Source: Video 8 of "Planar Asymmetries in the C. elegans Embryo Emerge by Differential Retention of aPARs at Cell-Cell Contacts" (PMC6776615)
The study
The authors film early C. elegans embryos, from about the 6- to the 8-cell stage, when left-right symmetry is broken. They study how flow of the actomyosin cortex and the anterior/apical polarity proteins (PAR-3, PAR-6, PKC-3) behave at the cell surface and at cell-cell contacts.

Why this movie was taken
To view one polarity protein from both sides of the embryo. Both panels show wild-type embryos expressing endogenously tagged PAR-3::GFP (grey/white; brighter means more PAR-3). Left panel: left side of an embryo, the side of the cell ABpl. Right panel: right side, the side of its sister ABpr. Spinning disk confocal, projections of surface sections; probably 16 planes 0.5 µm apart. The printed clock (h:min:s) runs from 0 to 8 min after completion of the ABp division; 49 frames, about 10 s apart. Scale bar 5 µm. Cells are not labelled and the axis directions are not marked.

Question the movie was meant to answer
Where is PAR-3 at the cell surface and at cell-cell contacts over time, and how do the two sides compare?

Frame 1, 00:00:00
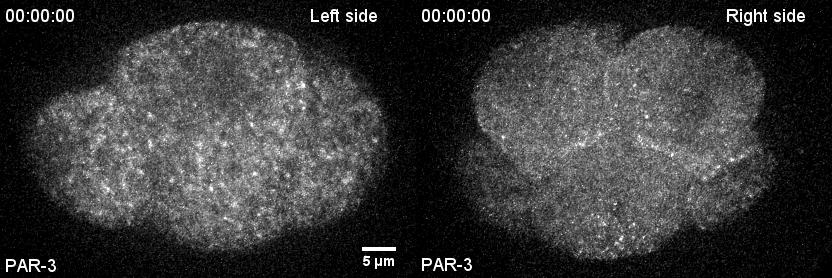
The AB lineage has just produced four daughters, which sit with EMS and the germline precursor P2 in a six-cell embryo where left-right symmetry is breaking. ABpl and ABpr are sisters from one division, yet they come to occupy unequal positions. Beneath each membrane lies a contractile actomyosin cortex. From other work, its flows are chiral and help shift these cells, and PAR-3, a scaffold that clusters with PAR-6 and PKC-3, favours the contact-free outer surface because signals from cell contacts exclude PAR-6 and PKC-3. Flow could carry PAR-3 clusters along, so the film asks whether PAR-3 stays spread over the surface or gathers at particular contacts, and whether left and right differ.

At this moment, with ABp cytokinesis just complete, PAR-3 on the left covers the exposed cortex as scattered clusters, sparser over part of the upper cell, probably ABpl, with no continuous line at its contacts. On the right, the surface carries finer, more even signal, but PAR-3 puncta already line up where the two upper cells, probably ABar and ABpr, meet the cells below. These are apparently separate embryos, so differences in focal depth or expression could contribute; one frame cannot establish asymmetry or flow.

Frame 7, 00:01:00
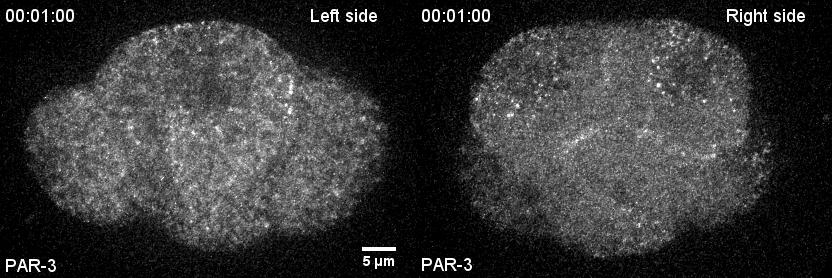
PAR-3 is being reorganised within a minute of ABp cytokinesis, and differently in the two views. On the left, the coarse clusters scattered over the exposed cortex dim by about a fifth while staying nearly as numerous, and from about 40 s bright puncta gather into a short file where the upper cell, probably ABpl, meets its posterior neighbour, probably P2. Local flow could deliver these clusters, but I cannot follow individual ones into the file, so assembly in place is equally possible.

On the right, the contact puncta first merge into a more continuous line by 20-30 s, then the line weakens without vanishing. Discrete PAR-3 clusters meanwhile appear on the outer surfaces of both upper cells, around dimmer patches. These cells also flatten together and the notch between them closes by about 50 s, probably as they relax after division. That reshaping may shift cortex and contacts in depth, so contact enrichment is not yet steadily increasing. Cell-cycle-regulated PAR-3 oligomerisation, known from the zygote, could also contribute.

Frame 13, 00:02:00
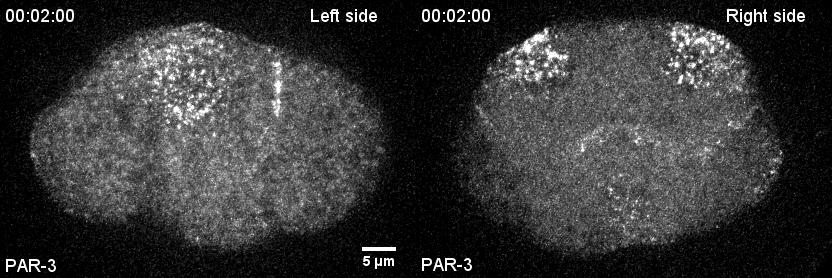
PAR-3 now resolves into two separate pools: dense caps on exposed cortex and, in the left view, a persistent line at one contact. In the upper left-view cell, probably ABpl, clusters build up near its outer margin by 01:20, partly encircle the dim central area, then fill it by 02:00. Cortex between this cap and the contact line stays sparse. Both upper right-view cells go through a similar ring-to-cap sequence, and their clusters become more tightly confined away from the lower contacts.

Cortical flow probably helps compact these caps, but clusters also brighten and appear inside the dim areas, so local recruitment and oligomerisation likely contribute. The left file fuses into a short line by 01:20 and keeps strengthening, suggesting local capture or retention. The right contacts carry only a faint, uneven arc, while a weaker group of clusters emerges on the lower cell. The upper left-view cell also flattens, so reshaping may bring some cortex into the projection.

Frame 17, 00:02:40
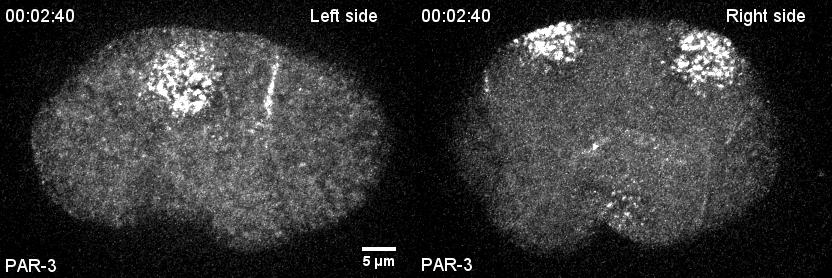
EMS begins cytokinesis while the PAR-3 caps on its AB neighbours condense. In the right view a cleft cuts into the ventral cell from 02:10 and is about 3 µm deep by 02:40, separating a posterior lobe, probably E, from an anterior one, probably MS; the left embryo bulges at the same place. EMS's few PAR-3 clusters sit beside the furrow and end up on the MS side, perhaps drawn there by cytokinetic flow, leaving the E side bare.

In the left-view cell, probably ABpl, outlying clusters disappear while those inside enlarge and crowd together, the lower edge of the cap brightening first, by 02:20. Total cap signal rises slightly as the cap tightens, so an inward-contracting cortex probably sweeps clusters together while oligomerisation or recruitment adds brightness. Both upper right-view caps tighten too, so condensation is not unique to one side.

The left contact line, probably where ABpl meets P2, stays separate from the cap across sparse cortex, becoming straighter and more continuous. Its lower end shifts toward the cap, tilting the line, and small puncta collect just beyond that end; EMS's division probably helps skew this contact. The right contact arc remains faint apart from one bright spot, with a weak second line where EMS meets the anterior cell, probably ABal.

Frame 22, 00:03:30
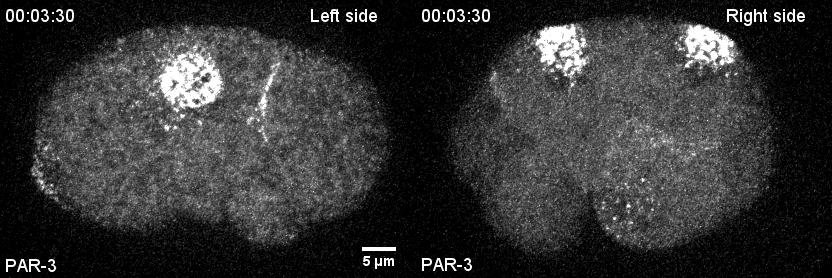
The PAR-3 caps finish condensing while EMS cleaves into two daughters. In the left-view cell, probably ABpl, the ragged cluster field becomes a nearly round, sharp-edged disc, narrowing from about 11 to 10 µm by 03:30. The margin far from the contact retracts about 2 µm while the near margin advances about 1 µm, so the cap's centre shifts slightly over 1 µm toward the contact. Total PAR-3 signal in the cap stays roughly constant, which favours asymmetric inward flow over loss at the far rim, though clipping of the brightest clusters limits that comparison. Both upper right-view caps also sharpen, with dimmer cortex bordering one.

The cleft between the EMS daughters deepens from about 3 to nearly 6 µm. PAR-3 clusters remain on the anterior daughter, probably MS, spreading apart as that cell rounds, and the posterior daughter, probably E, shows none. The sisters thus differ in surface PAR-3 from the start.

The left contact line persists and extends at its lower end, as puncta there join a bent tail. The right arc's bright spot briefly elongates into a short curve at 02:50-03:00, then breaks up by 03:20, so PAR-3 is not stably held there. Clusters also gather at the left embryo's anterior margin from 03:00, probably the cap of ABal forming or coming into view.

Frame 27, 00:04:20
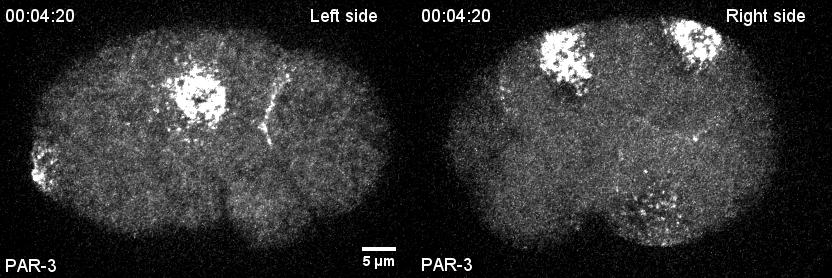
The PAR-3 cap on the left-view cell, probably ABpl, now travels across the cell surface, with little further condensation. Its centre moves about 2.5 µm, mainly ventrally along the contact line toward that line's lower end, leaving the sparse cortex between them about equally wide. The contact-facing edge stays sharp, whereas the opposite edge turns ragged and trails puncta. Directional cortical flow could carry the cap like this, though movement of the whole cell could contribute.

At the left contact, puncta beside the lower end form a small hook by 03:50, then merge into a kinked junction by 04:10, perhaps where ABpl and P2 meet E.

On the right, one upper cap elongates inward and the other shifts toward it, so cap movement is not unique to the left. The cleft between the EMS daughters is deepest around 03:30-03:50, then shallows to about 3.4 µm, probably as the new sisters press together after cytokinesis. PAR-3 clusters multiply on MS as this happens, starting a cap later than the AB cells did, and a faint PAR-3 line lies along the new E-MS boundary. The right arc still fails to stabilise, while the left embryo's anterior cap, probably on ABal, brightens.

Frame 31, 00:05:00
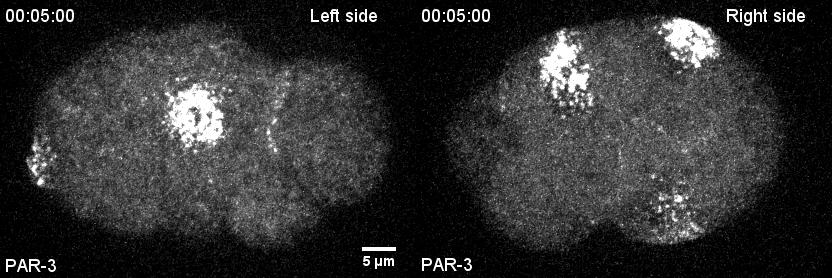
The left-view PAR-3 cap, probably on ABpl, keeps travelling while PAR-3 at the neighbouring contact is lost. The cap's centre moves about 3 µm farther ventrally in 40 s, toward the level of the contact line's lower end. That end shifts less than 1 µm, so the cap moves relative to the contact, strengthening the case for directional cortical flow over movement of the whole embryo. Trailing puncta thin out and the cap rounds again around small dim gaps, suggesting stragglers rejoin it or disperse.

The contact kink smooths by 04:30; the line then frays from its upper end and by 05:00 keeps only about 40% of its signal, mostly as separate puncta. The outer contour dips beside its upper end as P2 rounds, perhaps on entering mitosis, so this contact is probably remodelling. Loss of PAR-3 clusters or tilting out of the imaged depth could each explain the fading.

On the right, one upper cap, probably ABpr's, stretches farther inward and loosens at its leading end while ABar's stays compact. The MS clusters brighten and gather into a cap. The arc's bright spot fades and only a thin line on the E-MS boundary remains, leaving neither view with a strong contact line.

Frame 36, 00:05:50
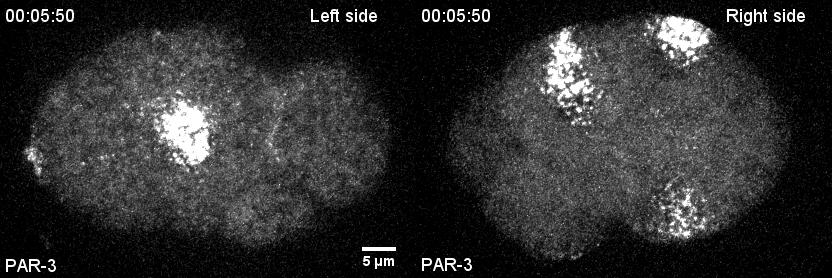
The PAR-3 cap on the left-view cell, probably ABpl, keeps moving at about 3 µm/min, but its path now veers away from the contact. It advances steadily parallel to the contact by about 2 µm while its near edge withdraws by a similar distance, mostly after 05:20, so the sparse cortex between them widens. The cap therefore isn't feeding PAR-3 into this contact. The cap's central gap largely fills and the round domain becomes an oblique patch, still sharp toward the contact and ragged with puncta on the opposite side. Directional flow combined with local shear could produce this, though cell rotation could contribute.

The fading contact keeps a weak line, so PAR-3 there is reduced but not completely lost, and P2 stands out as a nearly round cell behind it. The left anterior cap, probably ABal's, shrinks after 05:30, perhaps turning out of view.

On the right, the elongated ABpr cap extends slightly farther inward. The MS cap brightens and condenses, about two minutes after that cell separated from E, whereas the AB caps condensed earlier, after their own earlier division. The thin line on the E-MS boundary is clearest until about 05:20, then fades, so cap growth still outpaces any contact enrichment there.

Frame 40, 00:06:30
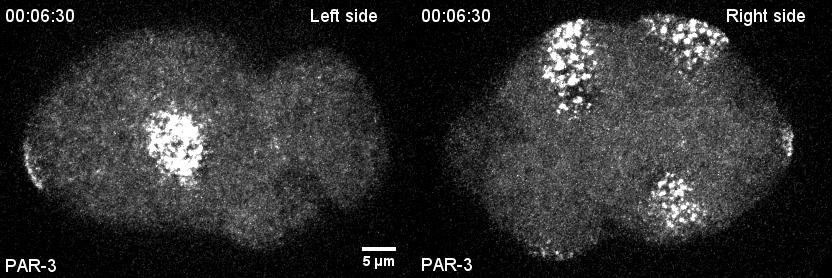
The AB-cell PAR-3 caps begin to loosen in both views, while the younger MS cap is still growing. On the left-view cell, probably ABpl, the cap continues obliquely at roughly 3 µm/min, moving along and away from the contact, which is now down to a few puncta. The cap returns from an oblique patch to a rounder domain, but gaps open across it until it looks like a mesh of clusters. Directional flow is probably still carrying it while inward compaction weakens; partial cluster disassembly or stretching cortex would look similar.

On the right, the elongated ABpr cap stops advancing: it widens into coarse, separate clusters and thins at its leading end, and the ABar cap dims. The MS cap instead shifts about 2 µm dorsally, brightens and stays compact. EMS divided after the AB cells, so each cap probably follows its own cell's cycle, with AB caps relaxing as MS's builds.

The left anterior cap lengthens along the rim, so its shrinkage was temporary. PAR-3 clusters appear at the right embryo's anterior margin from 06:20, probably ABal's cap turning into view, and strengthen along the ventral rim of the posterior EMS daughter, probably E.

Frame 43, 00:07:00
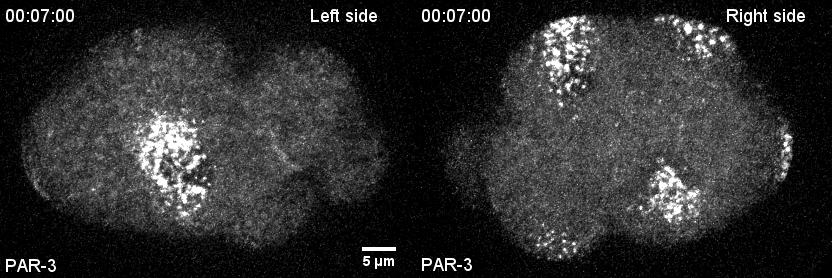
P2 begins to divide as the left-view PAR-3 cap stretches. The rounded posterior cell develops a shoulder by 06:50, and by 07:00 a small ventral-posterior lobe, probably P3, is set off from a larger dorsal one, probably C.

The cap, probably on ABpl, now stretches instead of moving as a unit: its leading end advances about 4 µm while its trailing end moves only about 1 µm, lengthening it from roughly 11 to 15 µm. Gaps widen inside it and, by 07:00, a dim notch cuts into its contact-facing edge. Its total PAR-3 signal barely changes, so clusters mostly spread apart rather than disappear, probably because inward contraction no longer holds the patch together or flow shears it. At the neighbouring contact, PAR-3 partly returns as a short, thin line where ABpl meets the dividing cell, perhaps because that contact tilts as the cell cleaves. The left anterior cap fades to a faint arc.

On the right, both upper caps recede toward the dorsal margin and thin, while the MS cap shifts dorsally by about 1 µm and clusters on E's ventral rim spread into view. Caps on the right move dorsally as the left one moves ventrally, which suggests the blastomeres roll slightly about the long axis. The anterior cap lengthens.

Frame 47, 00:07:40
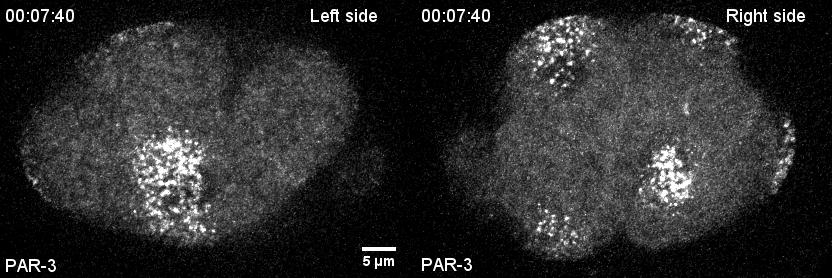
P2's daughters separate while the left-view PAR-3 cap, probably on ABpl, resumes moving and its clusters spread apart. The cleft at the posterior margin deepens from about 1.5 µm at 07:10 until the small ventral daughter, probably P3, stands apart by 07:40, and the larger one, probably C, fills the posterior of the view. Neither carries a PAR-3 cap here.

Both ends of the ABpl cap now advance about 3 µm, bringing it to the embryo's ventral edge, and the dense mesh breaks into discrete puncta as its notch persists. Weakened inward compaction or stretching cortex would loosen it this way. PAR-3 appears along the dorsal rim from 07:30 as the cap nears the ventral edge, so roll probably contributes; the travel I earlier credited mainly to directional flow may be partly rotation.

The returned contact line breaks into puncta by 07:10 and is nearly gone by 07:40, while the furrow between ABpl and C deepens and the ventral E lobe slips out of view.

On the right, the ABar and ABpr caps keep receding over the dorsal margin as the MS cap shifts dorsally about 2.5 µm and stays dense, and E's rim clusters become more visible, supporting roll. A short contact segment is visible around 07:20, then shrinks to one spot. PAR-3 therefore remains mainly in the outer caps in both views.

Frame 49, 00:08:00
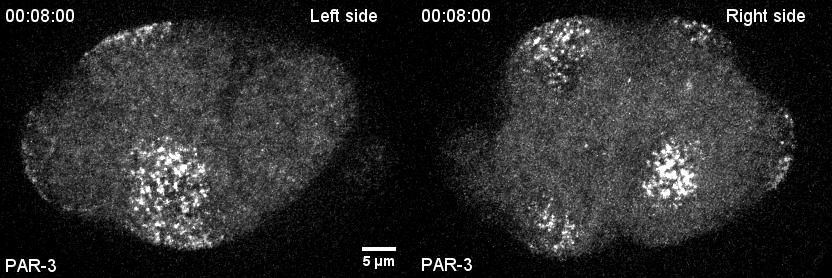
The left-view PAR-3 cap, probably on ABpl, keeps loosening while it still moves ventrally at about 4 µm/min. Its dense mesh opens into separate clusters, and the notch in its contact-facing side largely fills, so that notch was temporary. The upper edge retreats about 1.5 µm while the lower end stays at the embryo's edge, so some of the cap is probably passing over the rim and out of view. Relaxing or stretching cortex could spread the clusters, although loss of PAR-3 between them would look similar. PAR-3 strengthens along the dorsal rim, probably the cap of ABar or ABpr rolling over from the right side.

On the right, the ABar and ABpr caps dim and recede slightly, but the MS cap stops shifting and broadens modestly. Roll alone therefore doesn't explain all the cap behaviour there. The cleft between E and MS shallows, perhaps as these sisters flatten together again, and the last contact spot fades.

By the end, PAR-3 remains mainly in contact-free caps on both sides. The left view showed the stronger contact line, but it was transient, and two separate embryos cannot establish a consistent left-right difference.

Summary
PAR-3, a scaffold that clusters with PAR-6 and PKC-3, moves between dispersed cortical clusters, dense contact-free caps and brief contact lines. Just after ABp division (00:00), coarse clusters cover the left-view cells, while right-view contacts already carry puncta. By 00:40 the left surface clusters dim slightly and puncta gather at one contact, probably ABpl with P2. From 01:20 to 02:00 caps assemble around, then across, dim central areas, and by 03:30 they condense into compact domains. Contractile actomyosin flow could sweep clusters together; in a companion embryo a myosin ring closes around the PAR-6 cap over the same minutes. Local recruitment and oligomerisation probably contribute.

EMS divides between about 02:10 and 03:50. MS keeps the surface clusters and builds a cap later than the AB cells; E shows none until late, at its ventral rim. P2 divides from about 06:50.

From 03:30 the left-view cap, probably on ABpl, moves ventrally across the surface. Its displacement relative to the contact until about 05:50 supports local flow, but later travel probably includes embryo roll. The contact line holds at a plateau from about 02:00 to 04:20 and fragments by 05:00. The AB caps loosen from 06:30 with little loss of total signal on ABpl up to 07:00, while the MS cap stays dense until nearly 08:00. Relaxed contraction or cortical stretching probably explains the loosening better than cluster disassembly.

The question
The movie answers this partly. PAR-3 location is clear: it is mainly scattered at 00:00, then concentrated in contact-free caps on both sides (02:40, 05:00, 06:30, 08:00). Contact enrichment is secondary and transient. The left view has one strong line (02:40), punctate by 05:00 and lost by 08:00. The right view has early contact puncta (00:00), then only faint, unstable lines (02:40, 05:00).

The visible difference is therefore a stronger, later contact line on the left. A second wild-type left-side embryo in a companion movie repeats the line at the same contact, the ventral-moving cap and the line's fading, and PAR-6 and PKC-3 are enriched at that contact too, so the left pattern is reproducible. Only one right-side PAR-3 embryo, roll and limited imaging depth still prevent a firm left-right conclusion. Without an actomyosin marker in this movie, flow is inferred.

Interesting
1. Caps run on different clocks: the AB caps condense by 03:30 and loosen from 06:30, while the cap on MS, born after EMS divides, gains signal until about 07:20. The order is clear; the cause is uncertain. Cell-cycle control of PAR-3 oligomerisation or cortical tension could time this. Co-image PAR-3, histone and myosin, then delay mitosis in one cell or use an oligomerisation mutant.

2. Late in the movie, the left-view cap moves ventrally while PAR-3 appears at the dorsal rim; on the right, the MS cap moves dorsally and the ABar and ABpr caps recede over the dorsal margin. Cell positions indicate that both views have dorsal upward, so this fits one chiral roll seen from opposite sides. Confidence is moderate, because the embryos differ. Track whole-embryo volumes with membrane and nuclear markers, with and without chiral-flow perturbation.

3. The left contact line strengthens while sparse cortex separates it from the cap (02:40), suggesting local capture or retention. Separation is clear, but independent supply is a guess. Photoconvert cap PAR-3, bleach the contact line, and co-image the membrane to exclude tilting out of depth.

